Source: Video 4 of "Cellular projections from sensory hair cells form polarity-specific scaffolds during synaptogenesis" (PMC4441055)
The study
The authors use time-lapse confocal microscopy and serial block-face electron microscopy in living or fixed zebrafish larvae (2–4 days post-fertilization) to study how newly formed sensory hair cells become innervated, mainly in the lateral line.

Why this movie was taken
Most of the work is on lateral-line neuromasts; this movie looks at hair cells of another organ, the utricular macula of the inner ear, in an anaesthetised larva mounted in agarose. Hair cells are green (GFP); the transgenic line is not stated for this movie (the paper's other live imaging often uses myo6b:actin-GFP). No treatment is mentioned. Single panel, no printed clock or scale bar. The segment covers 7.5 h in 45 frames, so about 10 min per frame if evenly spaced, although the methods give 20-min intervals. The methods describe Z-stacks with 0.7 µm steps, shown as maximum-intensity projections or movies; whether this movie is a projection is not stated. Pixel size is not given.

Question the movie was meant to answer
How do the shape and behaviour of young hair cells in the inner ear change over several hours, and are they like those of lateral-line hair cells?

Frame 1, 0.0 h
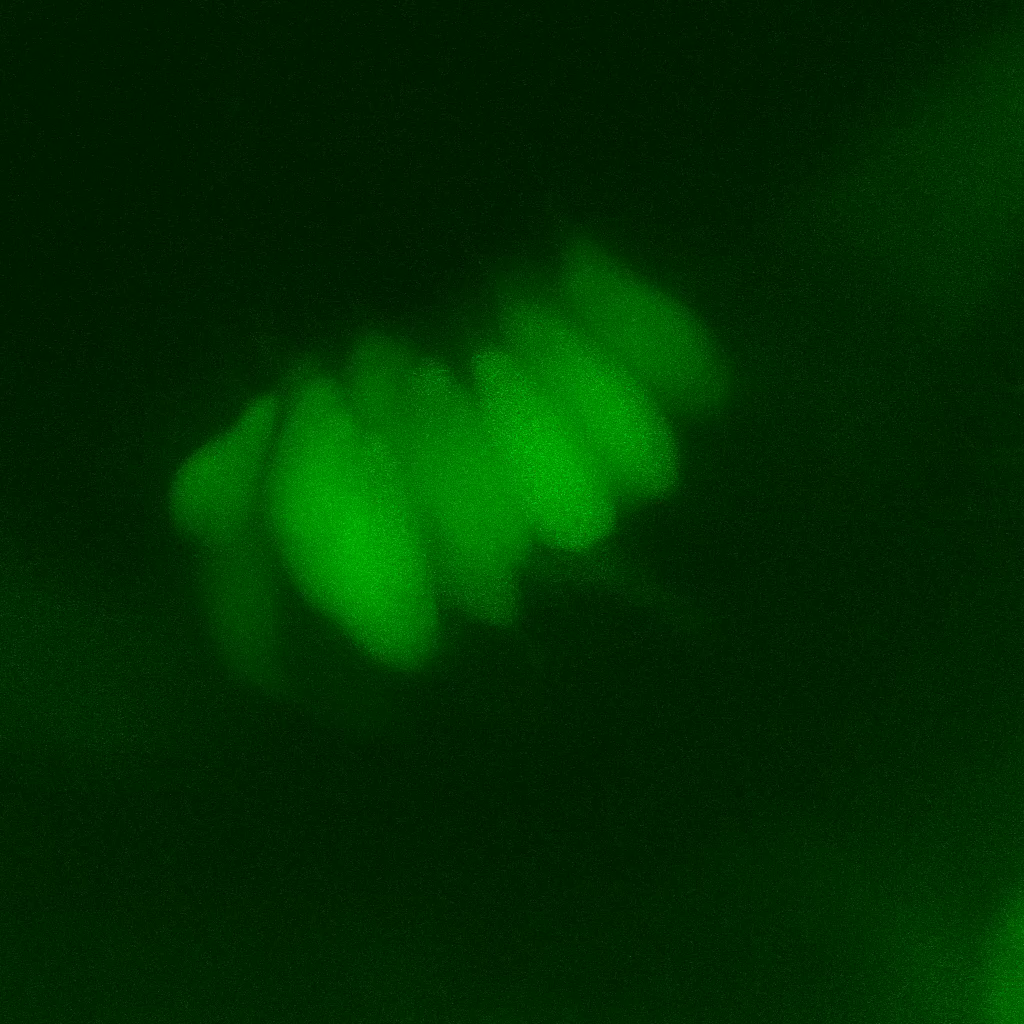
The utricular macula is a sensory epithelium of the inner ear that detects gravity and linear acceleration. Each hair cell carries an apical hair bundle coupled to the overlying otolith; deflection of the bundle opens transduction channels, and the depolarised cell releases glutamate from basal ribbon synapses onto afferent fibres of the statoacoustic ganglion. Supporting cells surround the hair cells and, in the growing larva, the macula keeps adding new ones. Each newcomer must acquire a nerve contact, and the movie asks whether young hair cells here stay compact or change shape at their bases, where innervation occurs, as lateral-line cells might.

At the start, about seven or eight GFP-expressing hair cells stand side by side in profile, most with a narrow end, probably apical, and a fuller, rounded base. GFP fills their cell bodies, and bundles are not resolved. The cells differ in brightness, which could reflect age and expression level or simply depth. Most bases end smoothly, but a very faint, thin streak runs obliquely beneath the middle cells, away from the epithelium. It may be a basal process from one hair cell, or out-of-focus signal; later frames must show whether it moves and which cell owns it. Supporting cells and afferents are unlabelled, so contact cannot be judged.

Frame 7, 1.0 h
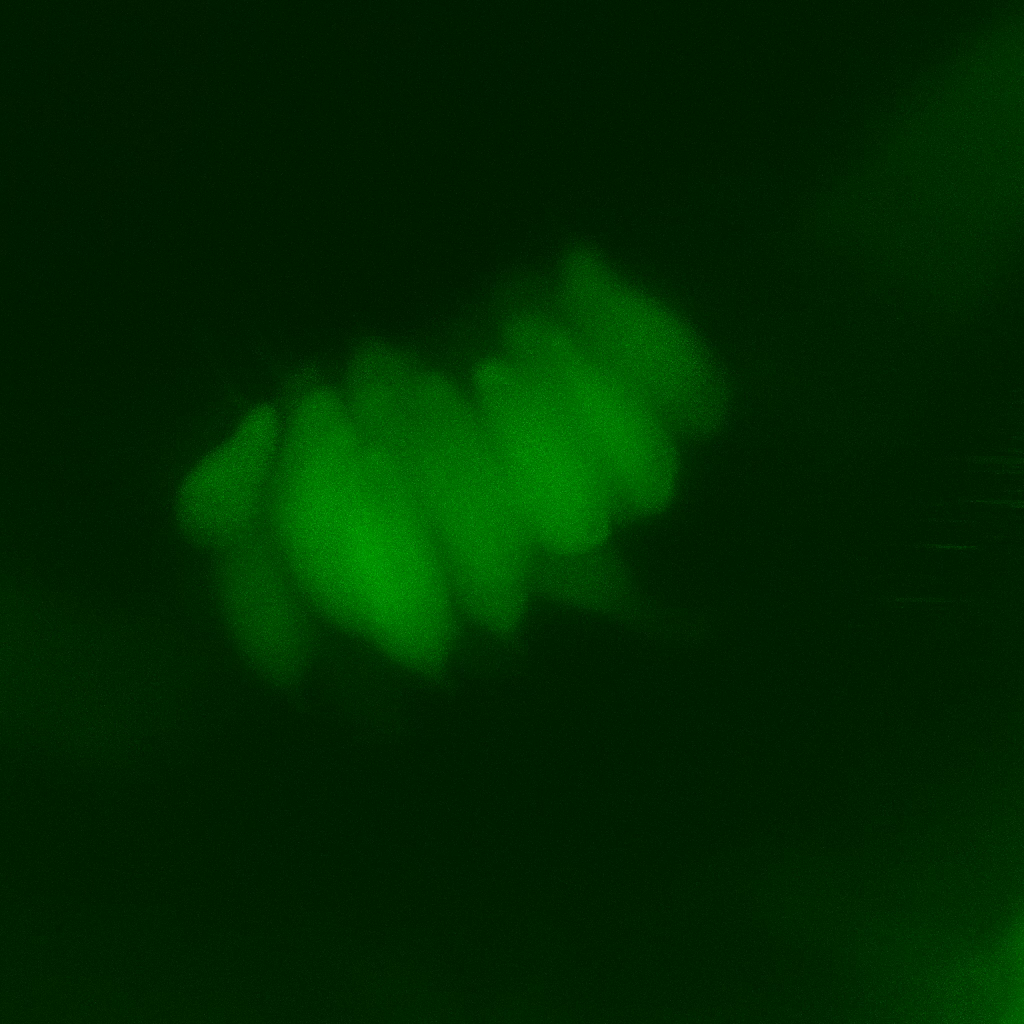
The faint streak now looks like a basal process of a hair cell: a dim, wedge-shaped body has gradually come into view beneath the middle cells, and it tapers into a thin extension running obliquely away from the row. The extension already lay along this path at the start, so the movie does not show it growing out. The body may be brightening because a young cell is accumulating GFP, but another dim cell at the opposite end of the row also becomes clearer while the brightest cells fade, so a slight change of focal depth, with some bleaching, could explain much of this.

From about 0.5 h, very faint hair-like threads rise from the narrow ends of cells at that opposite end. They are probably kinocilia or hair bundles, which supports the reading that the narrow ends are apical and the process basal.

The mature-looking neighbours keep their places and overall shapes. The large bright cell's rounded base becomes more pointed, perhaps through local remodelling, though a different optical level could do the same. If the dim cell is an immature hair cell, its process would probably carry its basal membrane toward territory where afferents might lie; contact remains untestable here.

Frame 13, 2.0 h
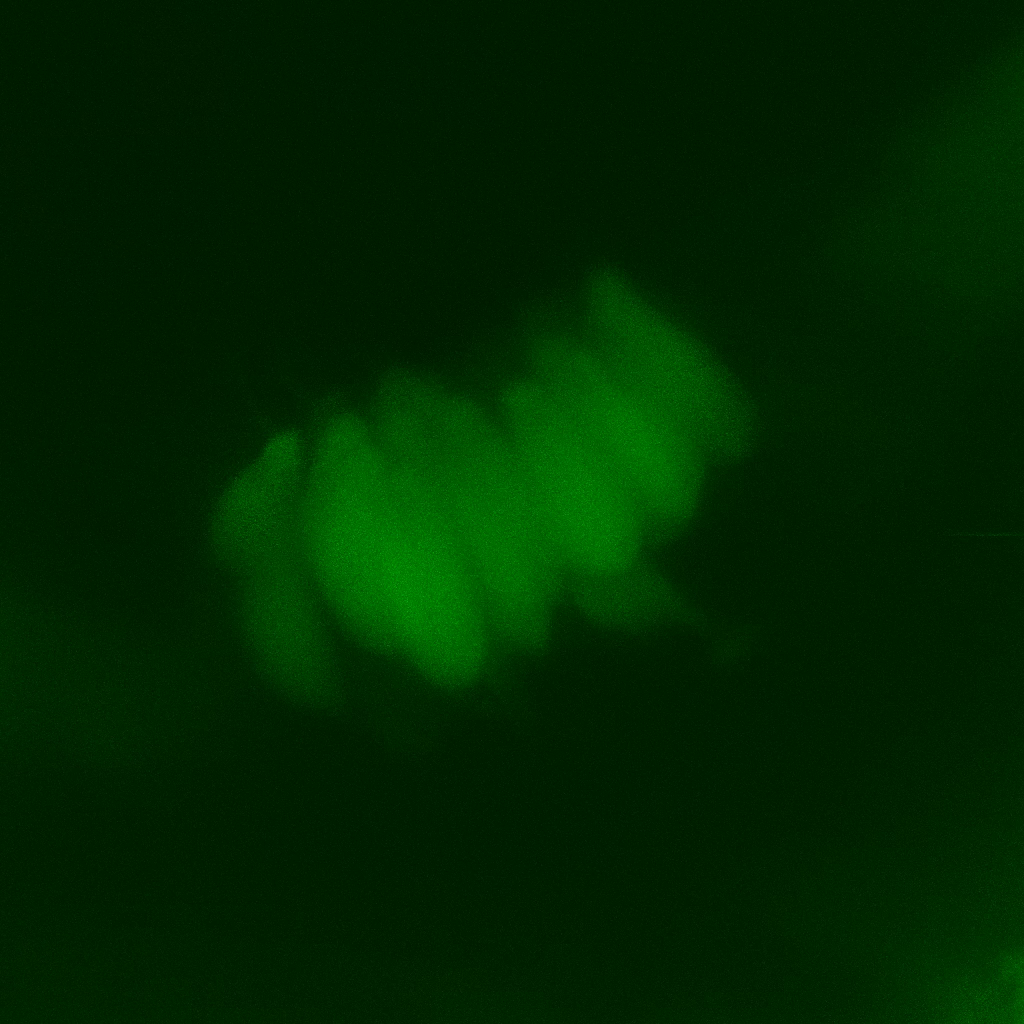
The dim, probably immature hair cell keeps its basal process, but the process pinches. Its continuous extension gives way by about 1.5–1.9 h to a wedge-shaped base and a separate faint swelling beyond a dark gap, and by 2.0 h a very dim link begins to bridge that gap. Allowing for the drift of the whole macula, this swelling lies about where the earlier streak ended, so the process shows no clear net lengthening. The swelling may be an enlarged tip on a neck that thins below visibility, or part of a process passing through focus.

The more mature-looking cells hold their order, but their bases are not entirely static. The large bright cell's base rounds again early, so its earlier point was transient. Its neighbour's base sharpens into a spike at 1.2–1.5 h, trails a very fine thread until about 1.7 h and is blunt by 1.9 h; the dim cell at the opposite end shows a brief small tail at 1.2–1.5 h too. This could be actin-driven probing, but both points appear in the same frame, as the whole row brightens slightly, so a focal shift may have helped reveal them. Over the hour GFP fades across most of the row, more consistent with bleaching or depth change than with lost expression.

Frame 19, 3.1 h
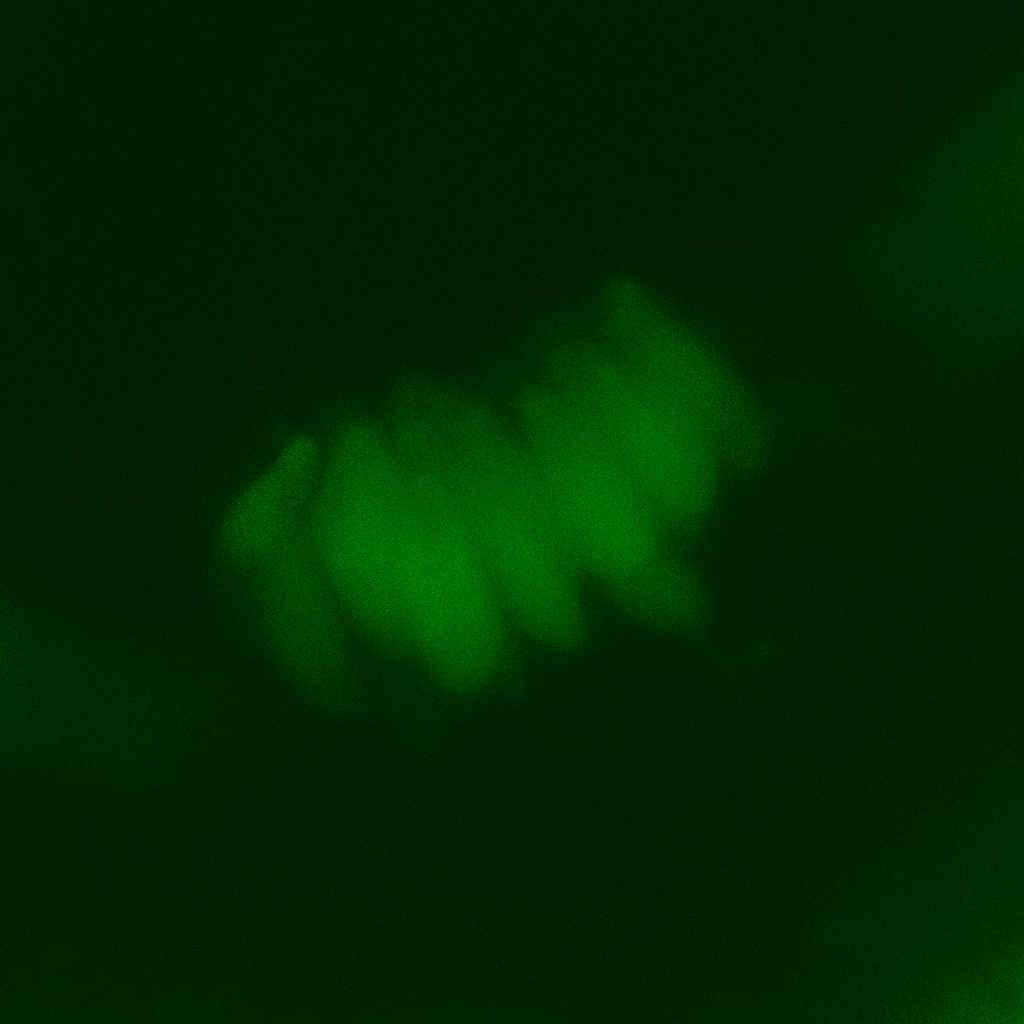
The dim, probably immature hair cell repeatedly thins and restores the neck of its basal process rather than simply extending it. At about 2.2–2.6 h its base tapers into a faint but continuous neck that reaches the distal swelling, so the swelling is probably the process's own tip and not a detached fragment. By 2.7–2.9 h the neck is almost lost and the swelling becomes an isolated spot. At 3.1 h the base is broad and blunt, yet a thin, curved thread again spans the gap. Beyond the drift of the whole macula, the swelling lies only slightly farther out. The cell may be drawing cytoplasm back into its body while the neck holds the tip. A neck tilting through focus could look similar, so neither retraction nor growth is established.

The middle hair cell, next to the large bright one, sharpens its base again near 2.9 h and keeps the point at 3.1 h, leaning toward the dim cell. This second episode makes local basal probing somewhat more plausible, though focus could still contribute. Its neighbours otherwise keep their order and broad shapes, so any remodelling is confined to individual bases.

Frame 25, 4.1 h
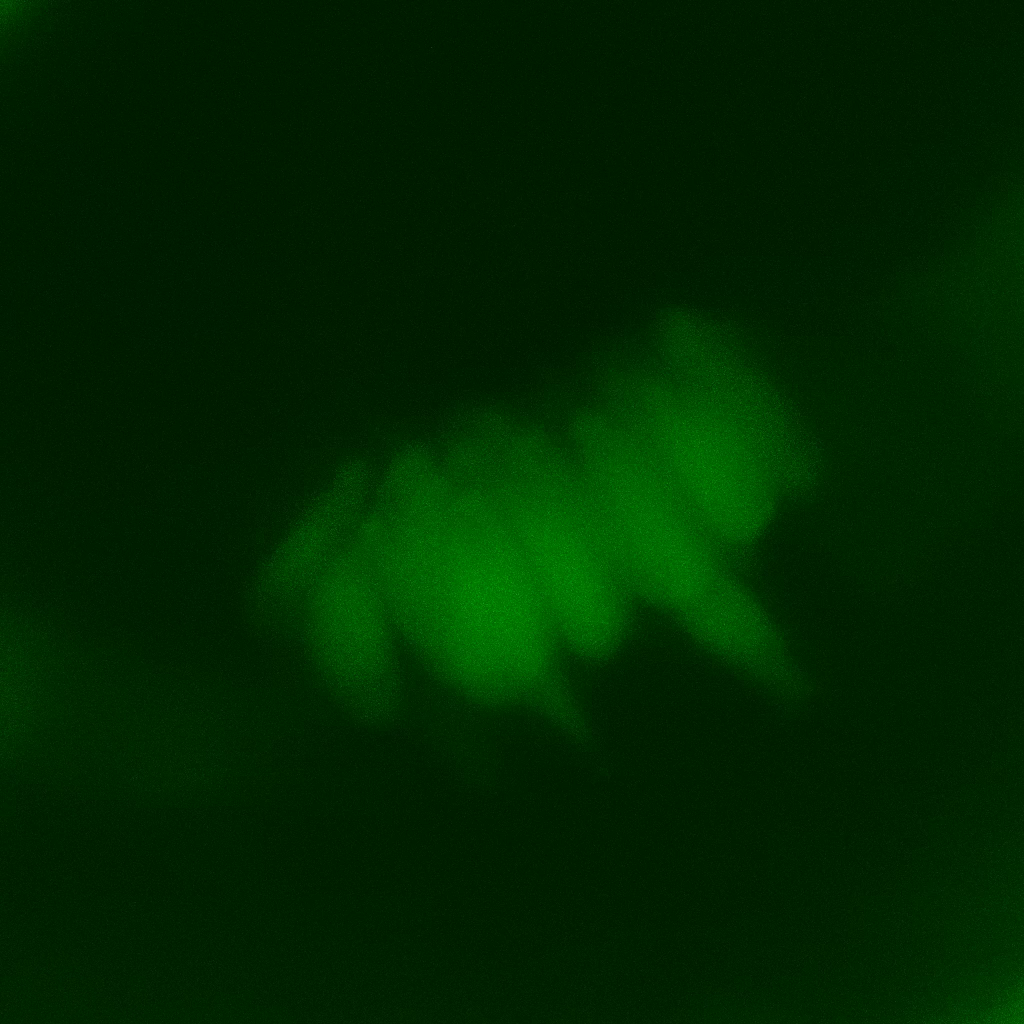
The dim, probably immature hair cell re-forms a stout basal process, so the blunt base at 3.1 h was temporary. The thread to the distal swelling strengthens at 3.2–3.4 h, and the base tapers continuously by 3.6 h. The process then thickens until it is a broad spike by 4.1 h. Allowing for drift, its tip lies about where the swelling was, which favours cytoplasm refilling a thin, persistent neck over new outgrowth.

A second, thinner process appears beneath the large bright cell. It is a very faint strand from about 3.2–3.4 h and becomes clear at 4.1 h. It may belong to that cell or to a dimmer one behind it. Meanwhile the middle cell stays pointed until about 3.4 h, then rounds off. These different timings suggest cell-autonomous, probably actin-based remodelling. Focus is shifting too, however: the cells at both ends of the row dim while the dim cell's process brightens, so part of both processes' emergence may be optical. Such processes could help find afferents, but no nerve is labelled here.

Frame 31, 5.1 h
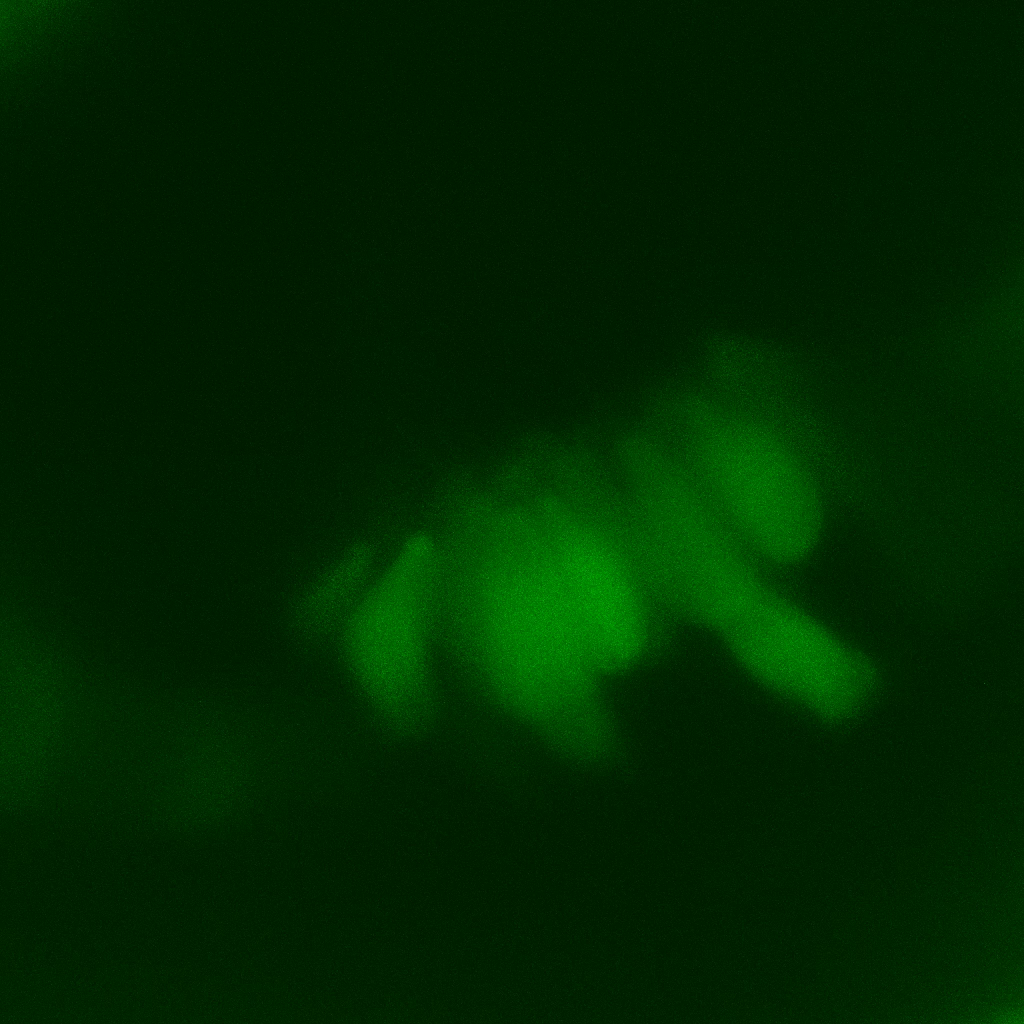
The dim, probably immature hair cell enlarges its basal process by widening it rather than lengthening it. The spike keeps a fine, tapering tip until about 4.8 h, then fills out to a rounded end by 4.9 h and a thick, blunt club by 5.1 h. Allowing for the macula's drift, the tip has advanced little, if at all. Cytoplasm may be flowing into a tip already held in place, but the process could also be moving more fully into focus. The process beneath the large bright cell broadens from a thin spike into a wedge by about 4.4–4.6 h, sharpens again at 4.8–4.9 h and is blunter by 5.1 h, again without clear elongation, so its shape fluctuates rather than simply swelling.

The neighbour closest to the large process keeps a smooth, rounded base, so this remodelling is not shared by every hair cell. However, basal regions brighten while the apical ends of the row and the outermost cells at both ends fade. The optical section is moving to another level of the macula, so the earlier dimming cannot be bleaching alone. Whether either widened end meets an afferent remains unknown.

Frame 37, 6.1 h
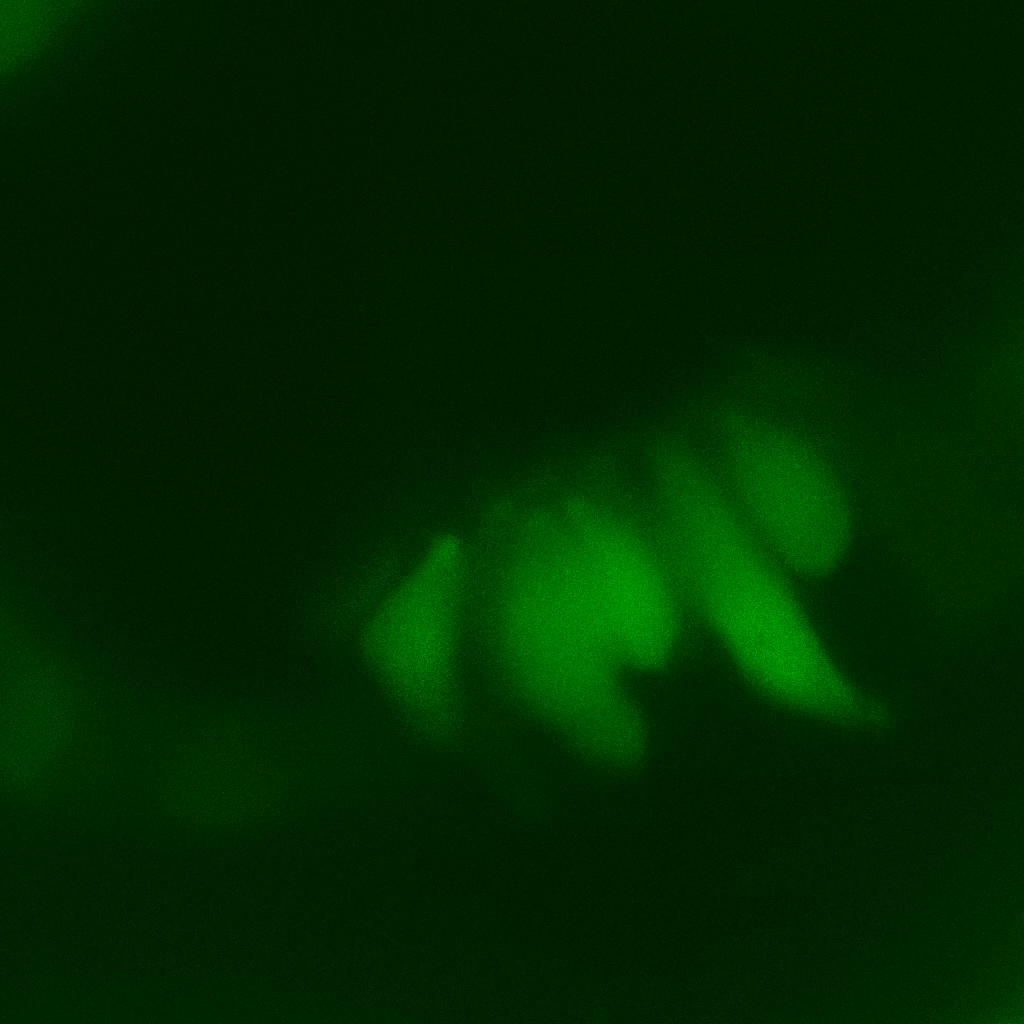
The dim, probably immature hair cell reverses its earlier swelling: cytoplasm seems to leave the end of the basal process and gather nearer the cell body. The club becomes slimmer at 5.3–5.5 h but keeps its blunt end, with a small point at one corner. By 5.6 h the end tapers as a shoulder bulges from the side; this becomes a broad, angular foot with a fine lateral point at 5.8–6.0 h and smooths by 6.1 h into a spindle trailing a thin tail. Allowing for drift, the tail ends about where the club did, so the tip may stay anchored while cytoplasm moves back and forth, probably through actin-driven contraction and protrusion. Focus still shifts, but the angular foot is hard to explain by focus alone.

The spindle now runs continuously from a narrow apical end to the tail, strengthening the view that the process belongs to one elongated hair cell. The process beneath the large bright cell sharpens by 5.6–6.0 h, then rounds by 6.1 h, with little net growth. The smooth neighbour remains compact, while the outermost cells seen at the start have almost left the optical section. Any afferent contact is still unseen.

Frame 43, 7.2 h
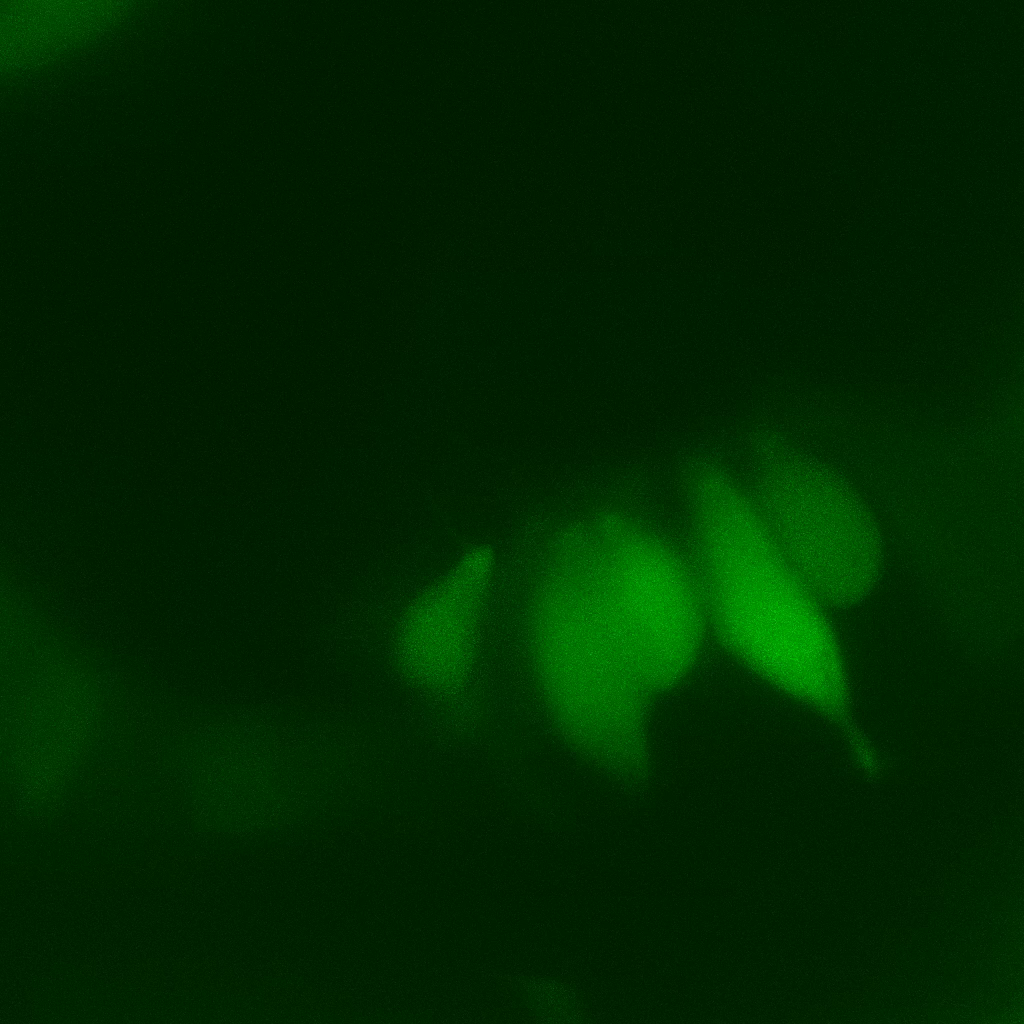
The elongated, probably immature hair cell gathers cytoplasm into its body again, leaving a thin basal neck with a small terminal swelling. At 6.3 h the base is blunt with a faint separate spot just beyond it, and at 6.5 h it tapers to a tip there. The lower body then broadens and becomes angular by 6.6–6.8 h. The neck stands out abruptly at 7.0 h, when the shoulder also carries a brief lateral point, and sharply by 7.2 h. This repeats in a clearer view the base, faint neck and distal swelling seen around 2–3 h, so pinching of the process looks like a recurrent state of this cell.

Allowing for drift, overall cell length has changed by only about 5%, but the tip lies to the side of its 6.1 h position by roughly one-seventh of the cell's length while the body's axis is much the same. My suggestion of a fixed anchor therefore looks too strong. The tip may swing and probe, or this may be a new fine protrusion, probably actin-based.

The process beneath the large bright cell becomes a broad, pointed wedge without net growth. The neighbour nearest the elongated cell stays smooth; its dimming suggests further focal change. Afferent contact remains unseen.

